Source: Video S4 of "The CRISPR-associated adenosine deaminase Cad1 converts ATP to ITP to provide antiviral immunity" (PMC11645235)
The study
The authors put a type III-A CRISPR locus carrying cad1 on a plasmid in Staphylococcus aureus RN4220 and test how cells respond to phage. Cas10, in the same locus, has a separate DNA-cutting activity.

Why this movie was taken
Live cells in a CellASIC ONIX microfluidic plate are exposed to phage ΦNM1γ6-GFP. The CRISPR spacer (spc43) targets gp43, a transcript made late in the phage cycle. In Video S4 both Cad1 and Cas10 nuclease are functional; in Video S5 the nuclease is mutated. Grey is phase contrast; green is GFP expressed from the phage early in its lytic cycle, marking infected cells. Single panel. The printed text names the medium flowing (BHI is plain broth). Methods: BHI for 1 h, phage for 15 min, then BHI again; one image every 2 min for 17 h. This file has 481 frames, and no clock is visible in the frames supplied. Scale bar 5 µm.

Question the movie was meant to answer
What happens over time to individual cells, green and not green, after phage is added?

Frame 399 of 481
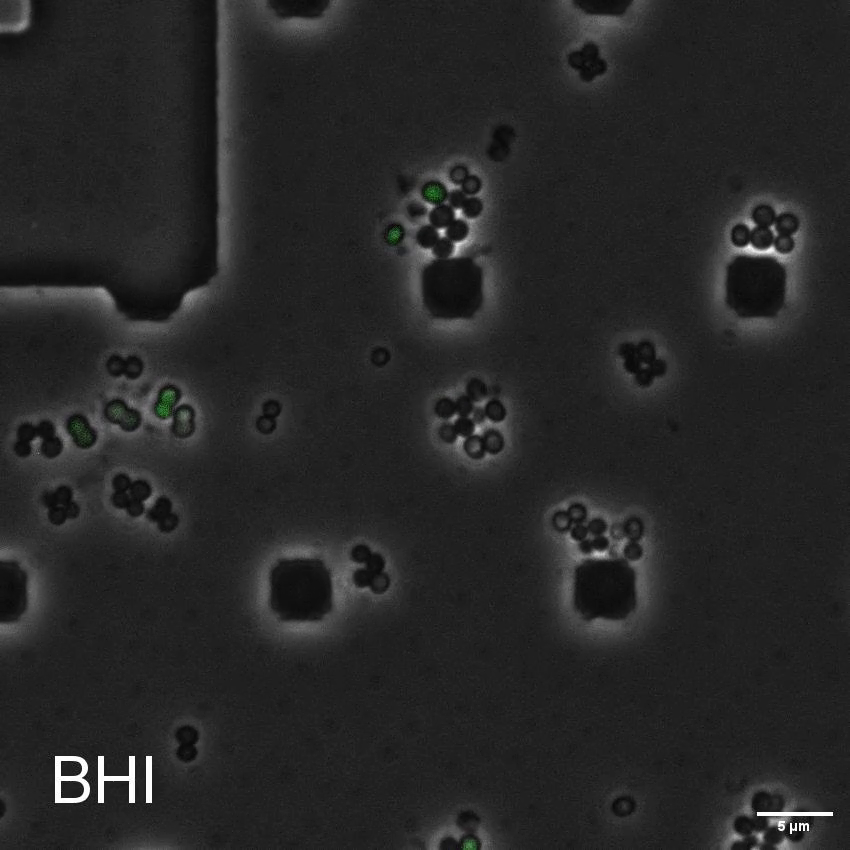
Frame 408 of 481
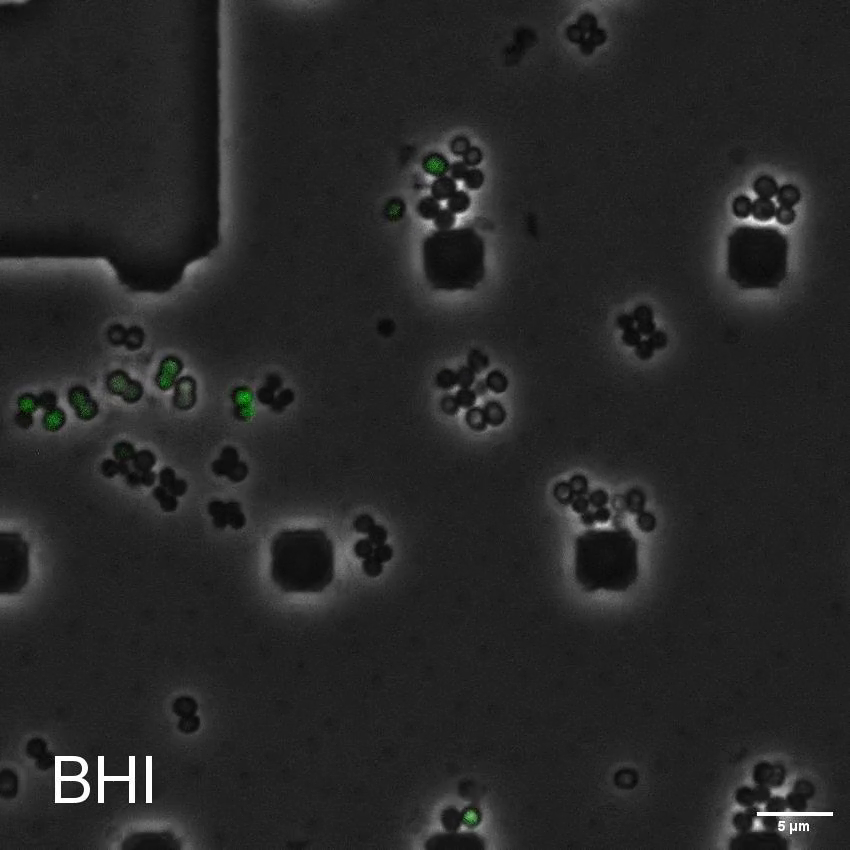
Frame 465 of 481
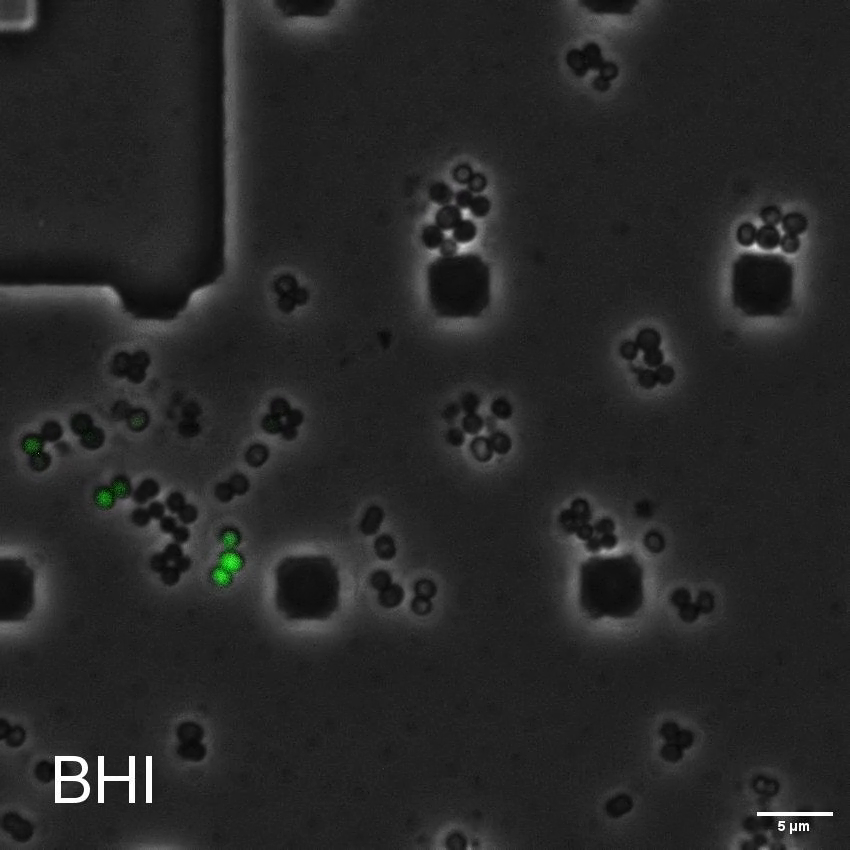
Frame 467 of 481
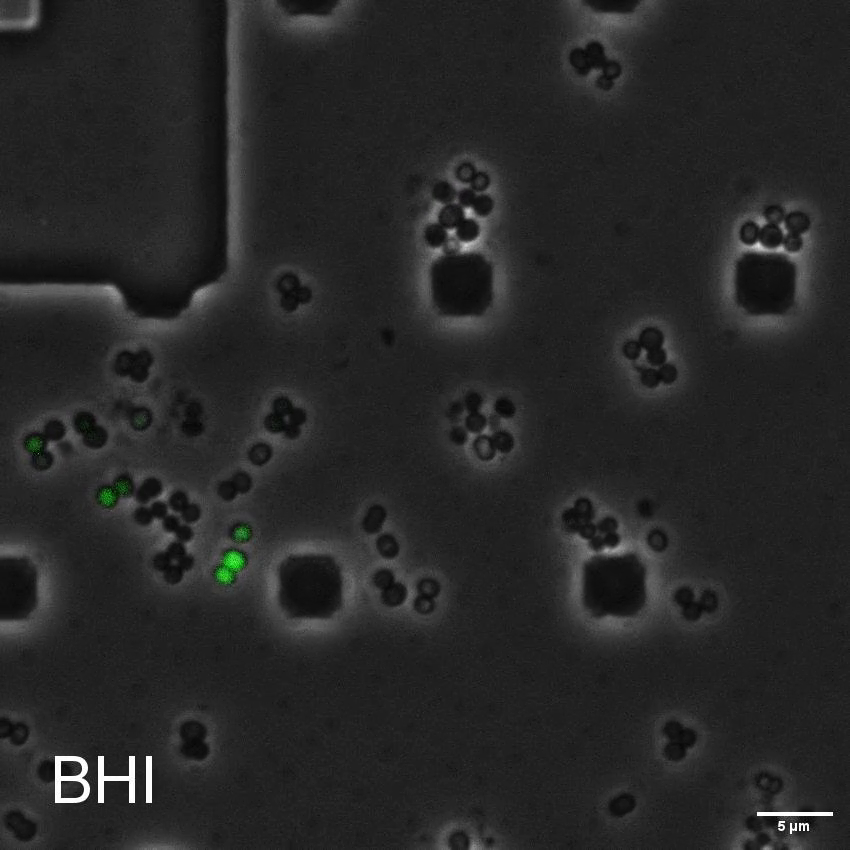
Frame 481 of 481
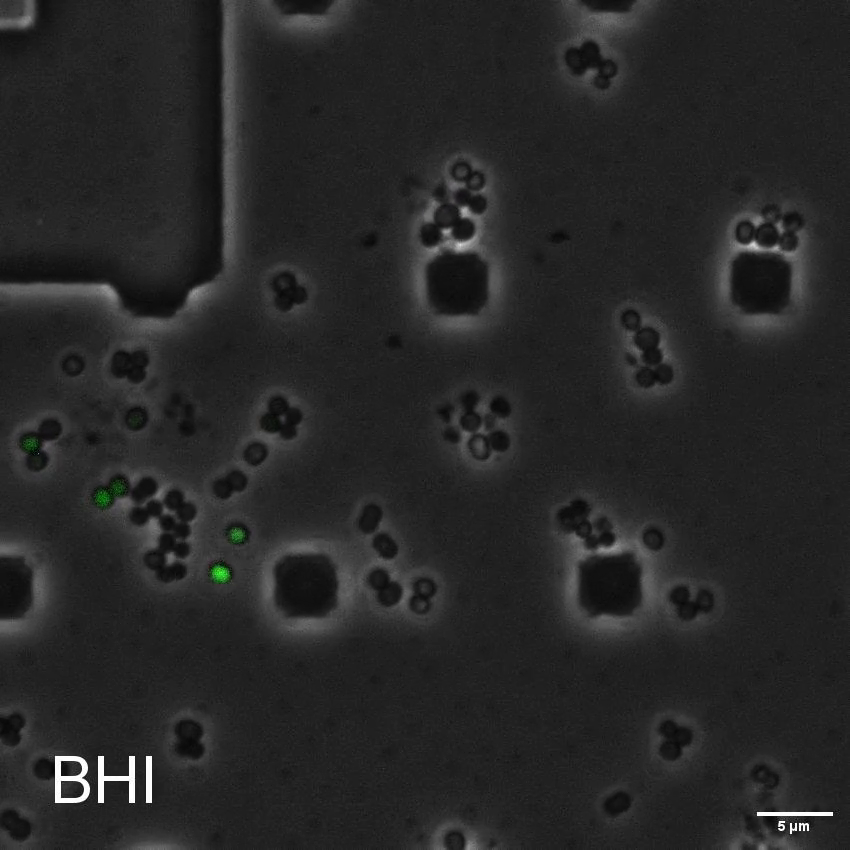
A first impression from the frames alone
The stall seems to repeat: many dark newcomers nearly stop multiplying after the second GFP wave. Seen: the group between the clusters grows from about three or four cells to about six around frames 385-408, then stays near six to the end. The four-cell group near the top is still about four from frame 408 to 481, and the lower pair is still about two from frame 398 to 481. These spans are about 140-165 min, or around three baseline doublings. A few pairs near the wall do reach about four, so growth is slowed and not abolished. The notes stress newcomer growth and do not point out this slowdown. Inference: a second stall timed with a second infection wave would favour a phage-linked effect on GFP-negative cells over a one-off handling fault. Nutrient or flow failure late in the run is an equally open reading, and cells carried off by flow could hide division.

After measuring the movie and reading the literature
Few late-arriving dark bacteria clearly stop multiplying
Of seven measured groups of bacteria that drift into view about 12 hours after phage exposure, three multiplied and then stopped near the time neighbours turned green, but only one of the three stayed wholly non-green, and the film cannot tell renewed infection from failing broth.

The question is whether dark cells that reach the field late are arrested as the first ones were.

The discriminating tests are missing or unhelpful, so that comes first. No GFP-free field of this genotype exists at this time, and displayed green is clipped to zero, so weak GFP in dark cells is invisible. A test I expected to favour infection did not: the clear slowdowns fall close together in clock time, as a phage wave or a medium fault would both give.

The movie's identity also needs correcting. Its clusters match Figure 7E row 3, Cad1 with nuclease-dead Cas10 and early-target spc14, at all five times. MMC5 matches the spc43 row. This is most likely Video S3, not S4 or S5.

Newcomers appear from about frame 380, some 700 min after phage. Of seven groups measured, three grew fast and then flattened: the middle group (break at frame 407), L1 (408) and L3 (413). Only the middle group is wholly non-green. It doubled in 52 min over frames 387-399 and did not grow over 426-448, then lost a cell. Two groups that the first reader called stalled, the top four and lower pair, were slow from arrival, and the pair kept enlarging. Two late groups rise partly by jumps that look like stacked cells toppling, so I do not count them.

Green rises among newcomers between frames 404 and 420, partly after the slowdown. In the first wave, one founder cluster, at far right, also stopped and never looked green. The spc14 target lies upstream of gfp, so arrest before visible GFP is plausible. I put renewed infection with Cad1 arrest at about 45%. Cause and mechanism are inference.

Failing medium is the main rival, about 30%: nearly everything is flat after about frame 425, and old founders change at 450-475. Continued greening of one group to frame 440 argues against it, weakly. Some MMC4 groups are also slow. No other movie repeats the finding: in MMC5, another genotype, dark newcomers overran the field, and MMC7 has none.

The paper says most cells of this genotype turned green and stopped; newcomers are not discussed, and the figure ends before them. The nearest published result is Csm6 with nuclease-dead Cas10 and an early target: no GFP, yet stalled. What remains new is small: one wholly non-green late group with Cad1, and a corrected label.

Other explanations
1. Late medium, flow or temperature failure (about 30%, raised after). For: breaks clustered in 407-413; nearly all groups flat after about 425; old founders fade or darken at about 450-475. Against: the green foursome gains green area from 416 to 440, so some synthesis goes on; L3 still grows at 0.47 per h in 415-424. Groups arriving at about 430 and 449 do not prove fresh broth.
2. Newcomers slow or damaged on arrival (about 15% as main cause). For: 2 of 7 groups slow from the first frames. Against: 3 of 7 grow fast first.
3. Geometry: stacked cells toppling, cells lost or carried off (about 8% as whole explanation). For: toppling-like jumps and cell loss; could create the rises in late and lower-right groups. Against: mid group's smooth plateau over 426-448.
4. Arrest spreading to uninfected neighbours (about 2%): untested.

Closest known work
PMC11708336 (opened; nearest). Same: S. aureus type III-A, Cas10HD, early-target spc15; cells 'did not express GFP, yet stalled their proliferation after infection'. Different: effector Csm6, phage PhiNM4g4-gfp, missing GFP attributed to Csm6 degrading the gfp transcript; no second wave in the passages read. What is left as new: the same look with Cad1, in late newcomers, in 1 wholly non-green group of 7.
PMC10808066 (opened). Same: Cam1, dead Cas10, spc14; majority green and stopped. Different: non-fluorescent cells read as uninfected and proliferating at lower phage dose.
PMC12409350 (opened). Same: single-cell division lag after phage despite CRISPR. Different: Pseudomonas, other CRISPR type.
PMC12162218, PMC12715507 (search abstracts only): other CARF effectors.
PMC11645235 (opened) is the source.

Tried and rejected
My first draft called slowing 'staggered' and used it against a medium fault; break fits put the clear breaks at 407, 408 and 413, so that claim is withdrawn. It also listed late and lower-right groups as stalls; their rises include toppling-like jumps, so they are dropped. Whole-frame phase correlation gave poor drift estimates; pillar templates replaced it. Box areas for pillar-right, wall pair and L2 were not used (cells enter, leave, topple, or show as rings). Early founder area was noisy, so founder growth is visual counts only. Positive control MMC4: the same segmentation sees a group grow (579, 1064, 2197 px at frames 1, 30, 60), but others there are slow or flat (717 px at 90-120), so slow dark groups are not unique to this genotype. Break-fit intervals treat box area as growth and do not cover toppling.

